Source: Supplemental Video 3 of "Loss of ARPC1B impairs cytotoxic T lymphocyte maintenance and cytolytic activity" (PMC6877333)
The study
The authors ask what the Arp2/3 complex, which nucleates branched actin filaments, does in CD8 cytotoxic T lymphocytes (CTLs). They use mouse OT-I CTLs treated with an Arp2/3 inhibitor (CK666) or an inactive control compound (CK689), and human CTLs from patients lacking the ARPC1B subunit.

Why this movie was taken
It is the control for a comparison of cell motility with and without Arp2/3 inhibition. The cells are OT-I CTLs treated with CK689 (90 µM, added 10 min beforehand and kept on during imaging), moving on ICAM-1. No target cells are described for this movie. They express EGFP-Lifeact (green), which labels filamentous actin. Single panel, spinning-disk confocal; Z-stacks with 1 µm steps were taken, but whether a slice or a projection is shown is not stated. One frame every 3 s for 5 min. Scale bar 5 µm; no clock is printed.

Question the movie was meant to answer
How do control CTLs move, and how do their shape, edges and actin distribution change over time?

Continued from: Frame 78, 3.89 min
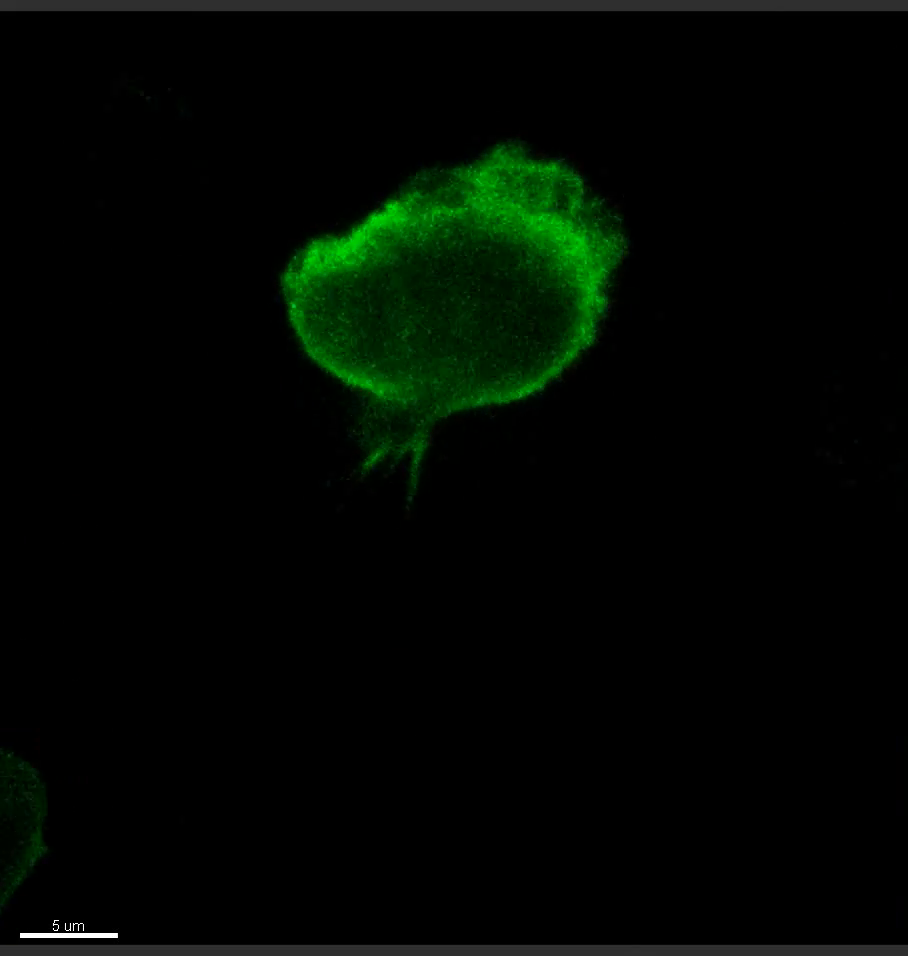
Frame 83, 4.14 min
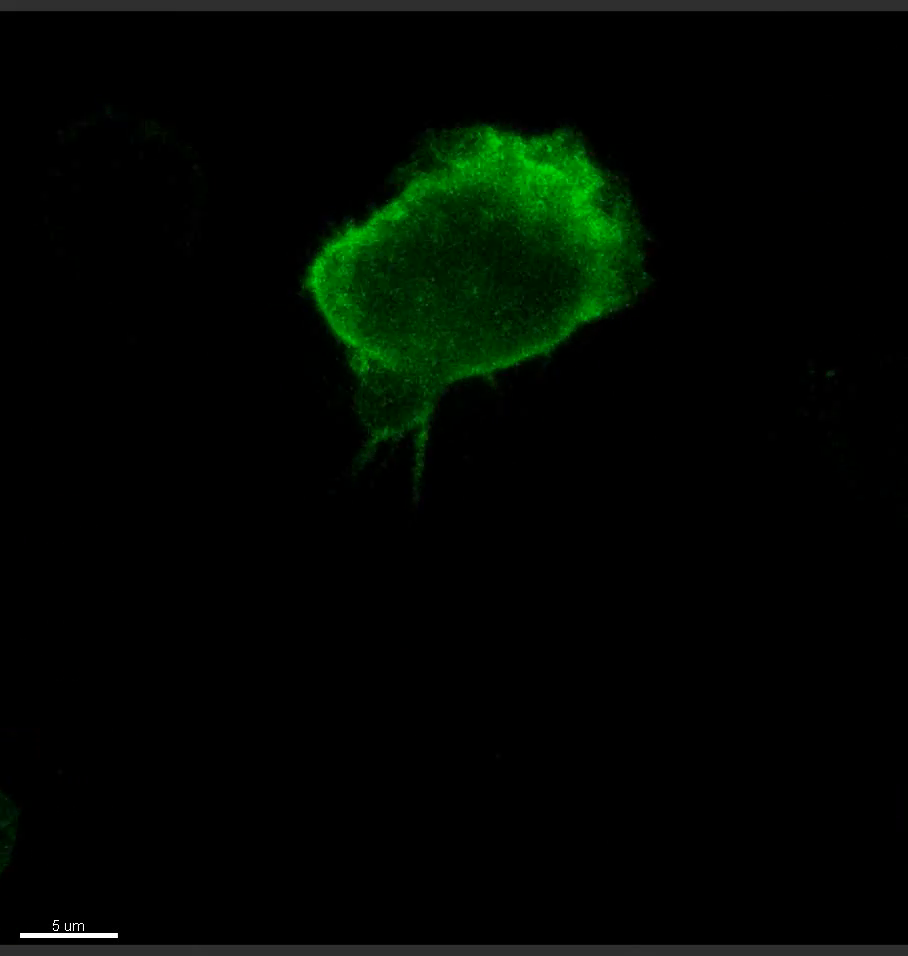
The central CTL is turning again toward its new flank, while its rear remains tethered. A thin sheet on that flank widens steadily and moves outward about 1.2 µm in 15 s (5 µm/min) as the old-flank corner withdraws about 1.1 µm, so Arp2/3-driven assembly probably now favours one side. The crest gains only about 0.9 µm, but a faint sheet beside it, toward the old flank, pushes out nearly 2 µm late on, so the choice is not absolute.

The dim patches between the front ridges narrow to slits and then fill into a continuous F-actin mesh. That fits ruffles folding back into the network; no vesicle is seen moving inward, but closing macropinocytic cups cannot be excluded.

The rear cortex advances about 1.3 µm while the uropod's spiked end hardly moves, drawing out a small lobe with a thin F-actin rim. This supports ICAM-1 anchorage and persistence of the uropod, though refocusing could sharpen its outline.

The lower neighbour moves almost out of view.

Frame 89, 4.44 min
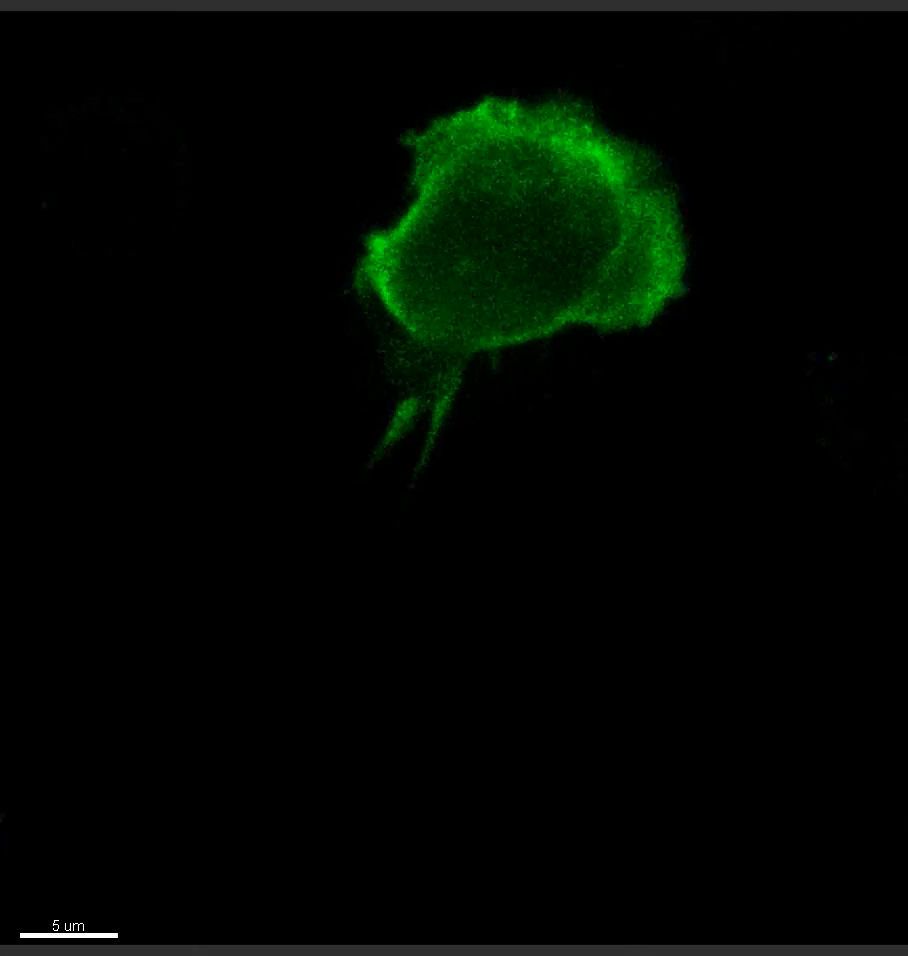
The central CTL is deepening its turn toward the new flank, which now carries a full lamellipodium. That flank advances about 1.8 µm in 18 s (6 µm/min) against 1.4 µm at the crest, while the old-flank corner withdraws about 2.6 µm (near 9 µm/min), so again retraction outpaces protrusion. The sheet becomes more than 3 µm deep, gains F-actin out to its edge and bulges rearward, with the cell body's cortex persisting as a thin line behind it. This repeats the first side lamellipodium and fits renewed Arp2/3-driven assembly there.

The crest stays active: its faint sheet toward the old flank fills with F-actin, so the front is not yet exclusive. Below it, the old flank bows inward to a thin cortical rim, probably under tension.

The uropod lobe fades and loses its rim, perhaps by thinning or lifting out of focus. Its spikes lengthen because their tips move 1 µm or less while the body advances about 1.5 µm, supporting lasting but yielding ICAM-1 attachment.

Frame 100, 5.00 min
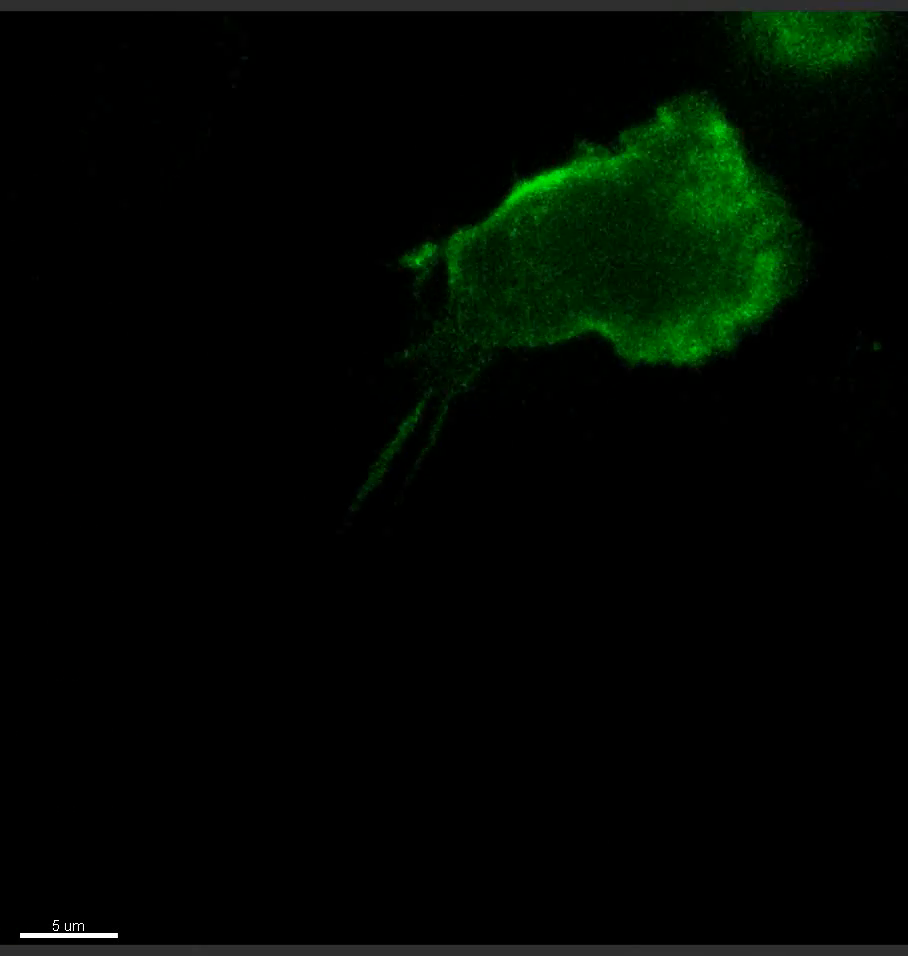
The central CTL has completed its second turn: the new flank is now its front, and the former crest has become a side. The new edge advances about 6 µm in 33 s (near 11 µm/min), while the old crest withdraws about 4 µm, its lamellipodium collapsing into a dense cortical F-actin cable.

The turn has two steps. The lamellipodium first deepens ahead of the body's cortical arc, which barely moves; after 4.75 min that arc dissolves and the actin-poor interior moves forward into the sheet. Protrusion thus leads, probably through Arp2/3-driven assembly, and the body follows once the old cortex is dismantled, perhaps helped by contraction behind.

The old-flank corner becomes the narrowing rear, leaving an actin-rich stub behind. The former uropod is now off-axis, with two thin spikes still pointing back. The outer spike's bright F-actin extends about 2 µm further back along its length, while its faint outermost end moves about 1 µm or less. The spike therefore probably remains anchored to ICAM-1 and fills with F-actin or comes into focus, although slow outgrowth is possible.

Another cell comes in near the front, as a faint haze by 4.65 min and a bright rim by 4.90 min, too late to have started the turn.

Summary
These CTLs crawl by coupling F-actin-rich protrusion, probably Arp2/3-driven, to rear contraction and adhesion release on ICAM-1. From 0 to 1 min, the central CTL advanced a broad front as its lobed rear narrowed to a tail. A side lamellipodium appeared by 0.45 min and became a second front, competing with the original from 1.4 to 2 min.

The side front won, and the cell reversed. Its direction of travel swung through about 180° between 0.8 and 3 min without the body ever stopping. From about 2 min the side front drew level with the old tail and engulfed it, while the original front lobe stalled, lost its dense F-actin band and became the new rear. The last pocket of the old tail probably closed into the F-actin ring on the flank (2.58 min) and faded there.

The new rear then contracted at up to 18 µm/min (2.83 min), and the cell glided as a fan about 17 µm wide (3–3.6 min). It ruffled, turned by roughly another 90° toward a flank lamellipodium from about 3.8 min, and elongated by 5 min.

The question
The movie answers the question clearly for this CTL, but only partly for control CTLs in general. The body moves continuously, at about 8 µm/min on average (roughly 5–13 over 15 s spans), with repeated redirection. Its shape shifts from lobed (0.00, 1.57 min) to tapered (2.53 min), fan-like (3.33 min) and elongated (5.00 min). Advancing edges are usually broad, with F-actin bands 2–4 µm deep, smooth or ruffled; withdrawing flanks keep thin cortical rims. Uropods concentrate F-actin in caps and trail fine spikes. Neighbouring cells also protrude and repolarise, but are mostly incomplete. Brightness steps at 2.58 and 3.74 min suggest small focus shifts, so the sudden appearance of the ring and spikes should not be timed as assembly. In the companion CK666 movie, the one tracked cell moves at roughly 3 µm/min with spikes, narrow stalks and uneven small sheets, without a lasting broad F-actin front. That fits a role for Arp2/3 in the broad front, but one cell per condition cannot establish it, and Lifeact does not distinguish branched filaments.

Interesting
1. A former front becomes the uropod (1.57–2.68 min), while the old tail is engulfed by a side front. Front and rear identities are thus interchangeable within about a minute. I am sure of the swap, which can be followed frame by frame, and moderately sure that the ring is the old tail's remnant. Image Lifeact with myosin II and a uropod marker such as CD43 or ezrin; a membrane dye and fluid-phase dextran would test the ring as a fold or macropinocytic cup.

2. In the last turn, a lamellipodium deepens before the cortical arc behind it dissolves and the interior advances (4.44–5.00 min). The arc may restrain the nucleus. The sequence is clear, the causality is not. Label nuclei and myosin, and locally activate Rac or inhibit ROCK.

3. Uropod fibres persist through a turn with their outer ends shifting only about 1–2 µm while the body travels much further (3.89–5.00 min), suggesting lasting LFA-1 anchorage that could steer the cell or leave membrane behind. I am moderately confident of anchorage, less of why one fibre's bright F-actin lengthens rearward late on. Use LFA-1 imaging, ICAM-1 patterns and laser cutting.

